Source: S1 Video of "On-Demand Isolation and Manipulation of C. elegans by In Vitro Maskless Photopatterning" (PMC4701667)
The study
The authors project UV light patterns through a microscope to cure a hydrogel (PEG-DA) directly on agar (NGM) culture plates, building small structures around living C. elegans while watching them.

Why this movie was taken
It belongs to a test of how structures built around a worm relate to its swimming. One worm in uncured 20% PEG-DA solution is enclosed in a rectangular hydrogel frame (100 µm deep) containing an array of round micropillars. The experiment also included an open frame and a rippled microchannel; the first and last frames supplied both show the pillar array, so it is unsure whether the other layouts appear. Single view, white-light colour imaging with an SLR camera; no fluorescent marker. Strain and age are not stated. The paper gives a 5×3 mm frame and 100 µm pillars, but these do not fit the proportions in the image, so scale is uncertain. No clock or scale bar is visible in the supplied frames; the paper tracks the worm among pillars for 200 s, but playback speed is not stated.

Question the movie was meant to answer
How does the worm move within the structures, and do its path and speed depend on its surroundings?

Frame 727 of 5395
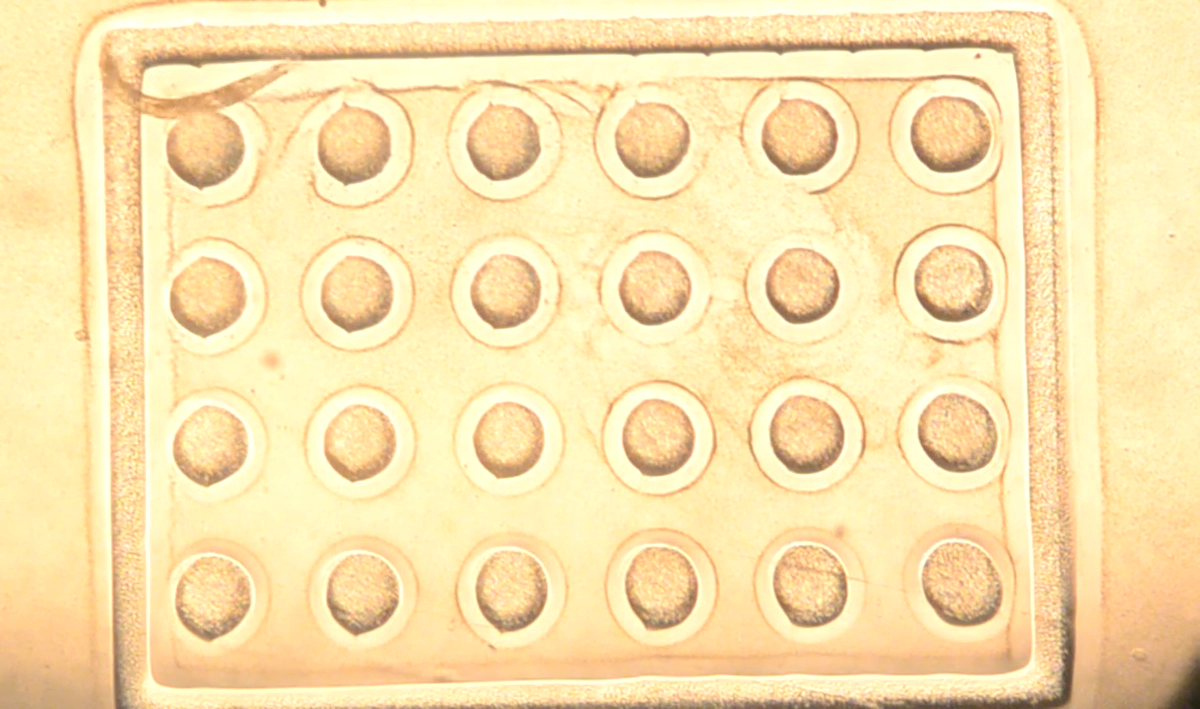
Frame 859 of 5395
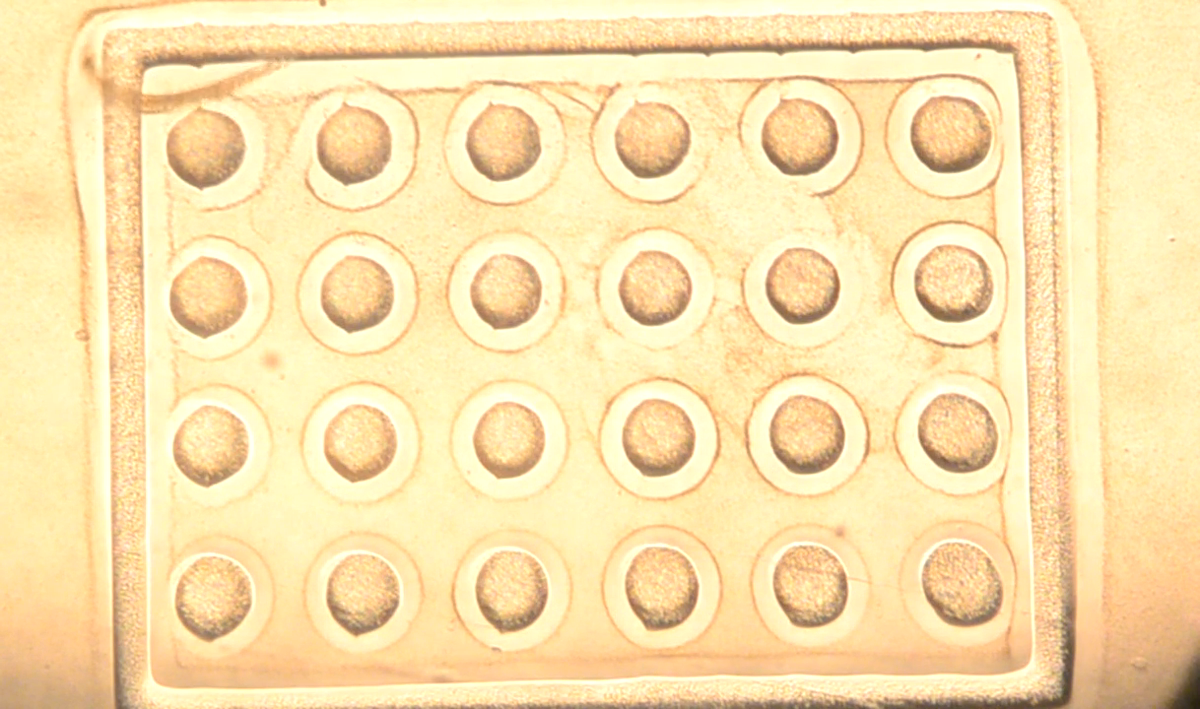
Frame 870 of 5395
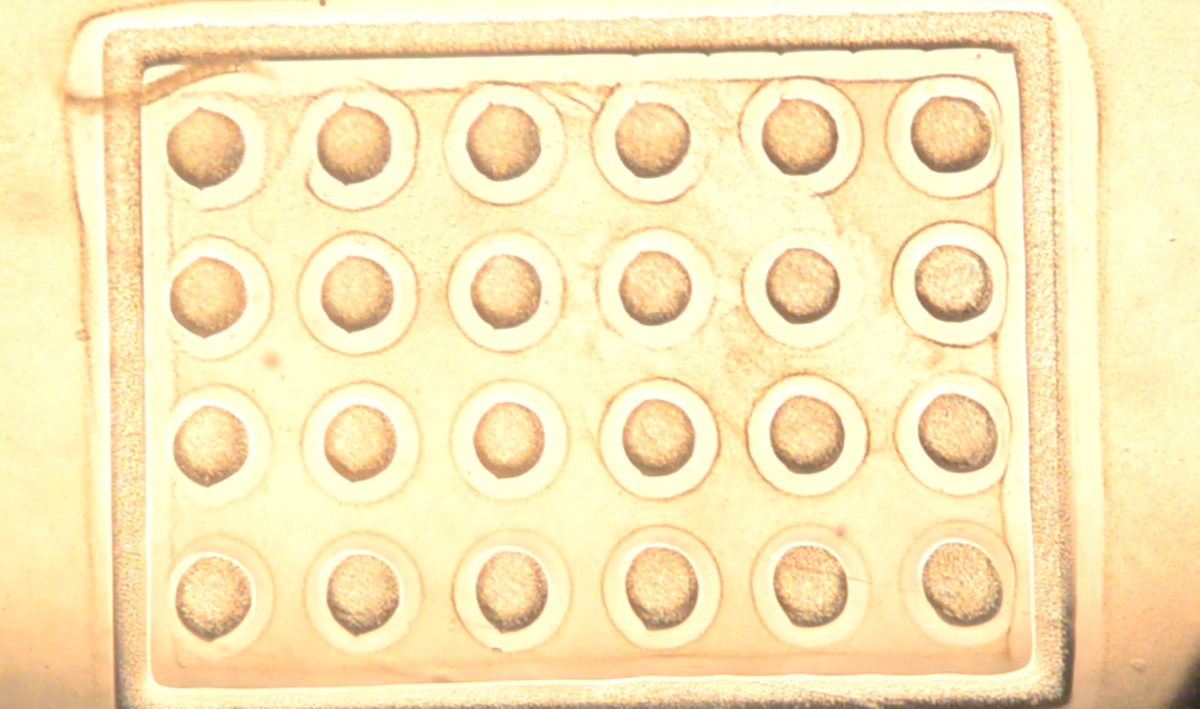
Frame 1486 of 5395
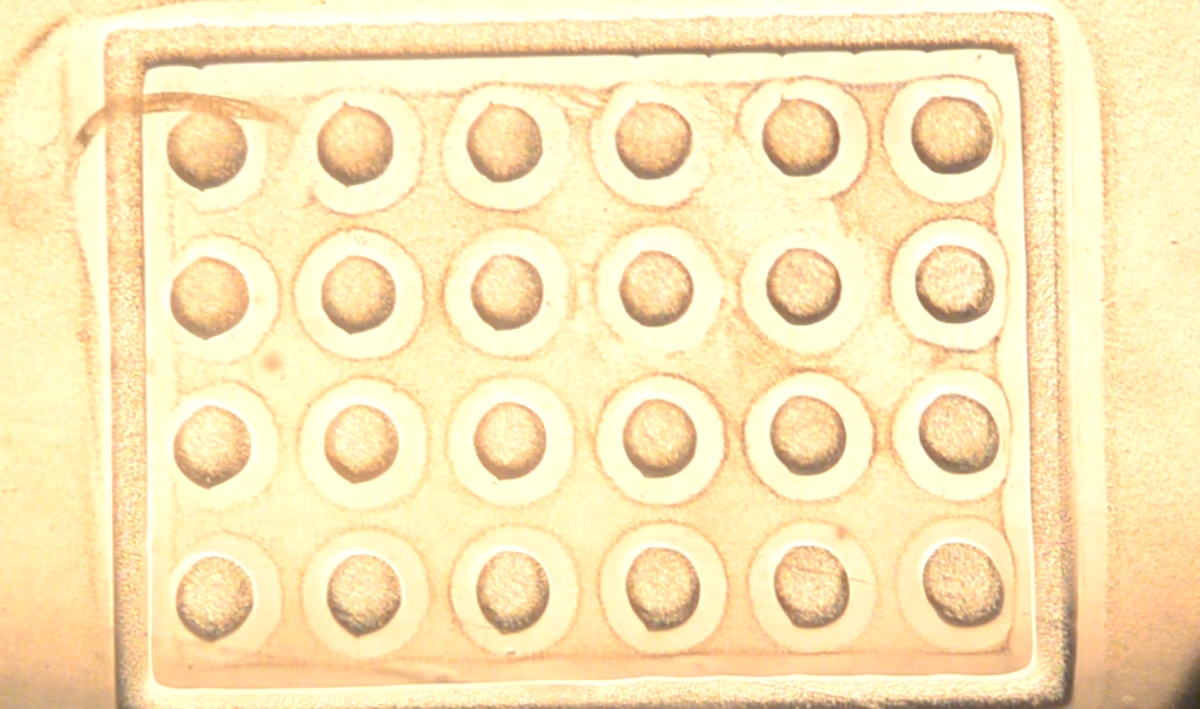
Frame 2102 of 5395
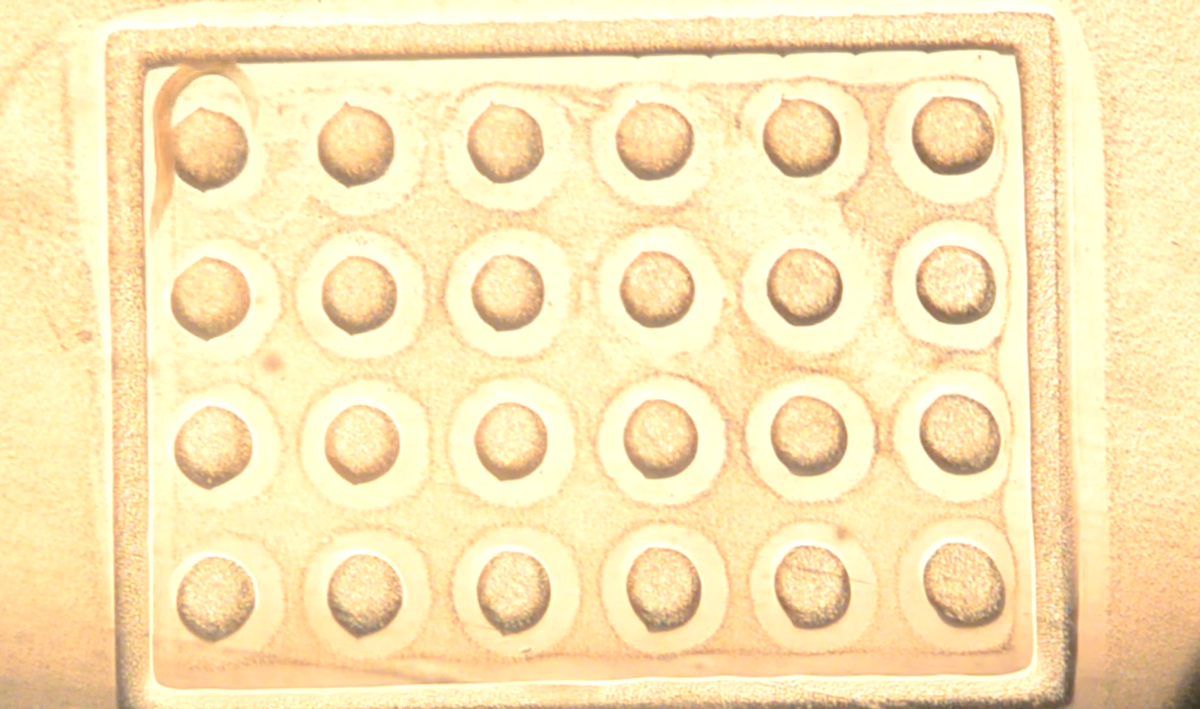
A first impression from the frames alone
Possible gradual swim-to-crawl gait change within one recording. Seen: early poses are mostly whole-body C bends and reversed arches (667, 945, 1084), repeating about every 25 frames as sampled. Many later poses are shallower S shapes or nearly straight (3446, 3585, 3862, 4557, 4974, 5252, 5391), and the body is often sharper. C shapes still occur late beside posts (3724, 4140). Established: C. elegans uses long-wavelength C bends in thin fluid and shorter, slower waves when mechanical load is high, as on agar. Inference: a thinning liquid film or tighter confinement may have moved the motor circuit along this gait range. The notes treat the motor rhythm as constant and credit the structures for changes in travel. A time-dependent change in the medium would confound any comparison between layouts filmed in sequence.

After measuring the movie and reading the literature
Worm moves less and pauses late, not crawling
In this one recording a swimming worm becomes weaker and pauses more in the last third, even at similar contact with posts and walls, but it does not show the short, deep waves of crawling.

The test that matters most went against my first view. I had put the weaker late movement down to the worm being lodged against a post and a corner. When samples are matched for contact, activity still falls: with the mid-body near a post, median shape change is 3.9 early (65 samples), 3.6 in the middle (91) and 1.5 late (174). Away from posts and walls it is 4.0 in the middle (20) and 2.6 late (11). Contact itself hardly predicts activity. Cause and film depth cannot be tested in this movie, and one worm in one recording carries the whole result.

The first reader saw large C bends early and shallower or straighter shapes late, and suggested a gradual move from swimming to crawling. The early rhythm is there: about 20.5 frames per cycle in the open frame and about 25 in the upper-left corner. Sampling allows faster values, but those would make the wave run from tail to head. Late frequency could not be measured because the fits are poor.

Late bends are weaker in the upper-right corner and along the top wall, and 21 of 26 still bouts start after frame 3590. The change is not gradual: activity is mostly high until about 3500, drops, recovers after the worm unwinds from a post (1 of 1 event), then drops again. The share of C shapes depends on the tracing method, so a switch from C to S is not shown.

Crawling is not seen. It should bring deeper curvature and waves shorter than the body. Late curvature is mostly lower, and the wavelength proxy stays above one body length in 7 of 7 windows. Some measures do lean toward higher load: the proxy shortens from open frame to middle array, the period lengthens between open frame and corner, and background texture rises. The texture on the right is settled by 1351, long before the drop near 3560, and posts were added along the way, so these cannot be assigned to film thinning.

The paper draws the film under a coverslip (Fig 1), plots only path and speed (Fig 3), and reports no posture or time course. Stop-and-go swimming is known. What stands is modest: this worm's activity changed with time at similar contact, so the reader's warning about comparing layouts filmed in sequence is reasonable, while the swim-to-crawl explanation is not supported.

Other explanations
1. Mechanical wedging between post and corner (about 20%; my first choice before a check, which went against it). For: the head is at the upper-right corner and the mid-body at a post while only the head sweeps. Against: contact barely predicts activity, the upper-left corner was active (1 of 2 corners low), and activity is still 2.07 off the walls at 4654.
2. Higher load from a thinner film or tighter gap, including a partial shift along the swim-crawl range (about 12%; a full crawling gait about 3%). For: static surface texture rises, outside right 2.2 to 6.45 by 1351 and outside left 1.7 to 4.5; period lengthens from about 20.5 to 25 frames between open frame and corner; the wavelength proxy shortens early to middle; by the first tracing shapes with two or more inflections rise from 0 to 0.26 (0 to 0.07 by the second). Against: crawling should have higher curvature; most right-side texture change is over by 1351, with activity unchanged to about 3500; the vigorous spell at 4879-5100 shows reversal; Fig 1b draws a coverslip on the film, though the Methods say a cover, if used, is removed.
3. Posts impose shorter waves (likely contributor to the early-to-middle shortening, not to the late drop). Posts were added once, so posts and time cannot be separated.
4. Sampling, exposure or tracing artefact (about 5%). Shape statistics do depend on tracing; the late activity drop appears in both.

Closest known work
Nearest: PMC7478975 (passages opened): in liquid, swimming stops and resumes suddenly, with short rests between beating as well as longer resting. Same: on-off swimming. Differs: buffer chambers and long recordings; here pauses of about 2-5 samples, in a pillar array in PEG-DA.
PMC2834598 (passages opened): swimming alternates with quiescence lasting minutes. Same kind; the bouts here are much shorter.
PMC2430527 (passages opened): posts in open wet chambers raised bend frequency (1.5 to 1.92 Hz) and speed. Same type of arena; here activity falls late.
PMC4277086 (passages opened): crawling is slower, shorter in wavelength and more curved than thin-fluid swimming; load shifts these gradually. Differs: curvature falls here and the wave stays longer than the body.
PMC2714959 was not available.
Left as new: only that one worm's activity fell at matched contact within this recording.

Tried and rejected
My first conclusion, local obstruction at about 75%, was rejected after the matched-contact test. Dense decoding of S1 was refused. The first open-frame trace was contaminated by tracks (rms about 4.9) and was replaced. C/S share depends on tracing and was not used as main evidence. Inflection counts rise late by the first tracing (0 to 0.26) and hardly by the second; reported as going partly against me. Late periods fit poorly and are not called frequencies. Wave direction was tested in the open frame but assumes forward swimming and head identity judged by eye. Frame rate (about 24 per second from 200 s over about 4,870 frames) is inferred and not used in tests. A test of film depth cannot be run.

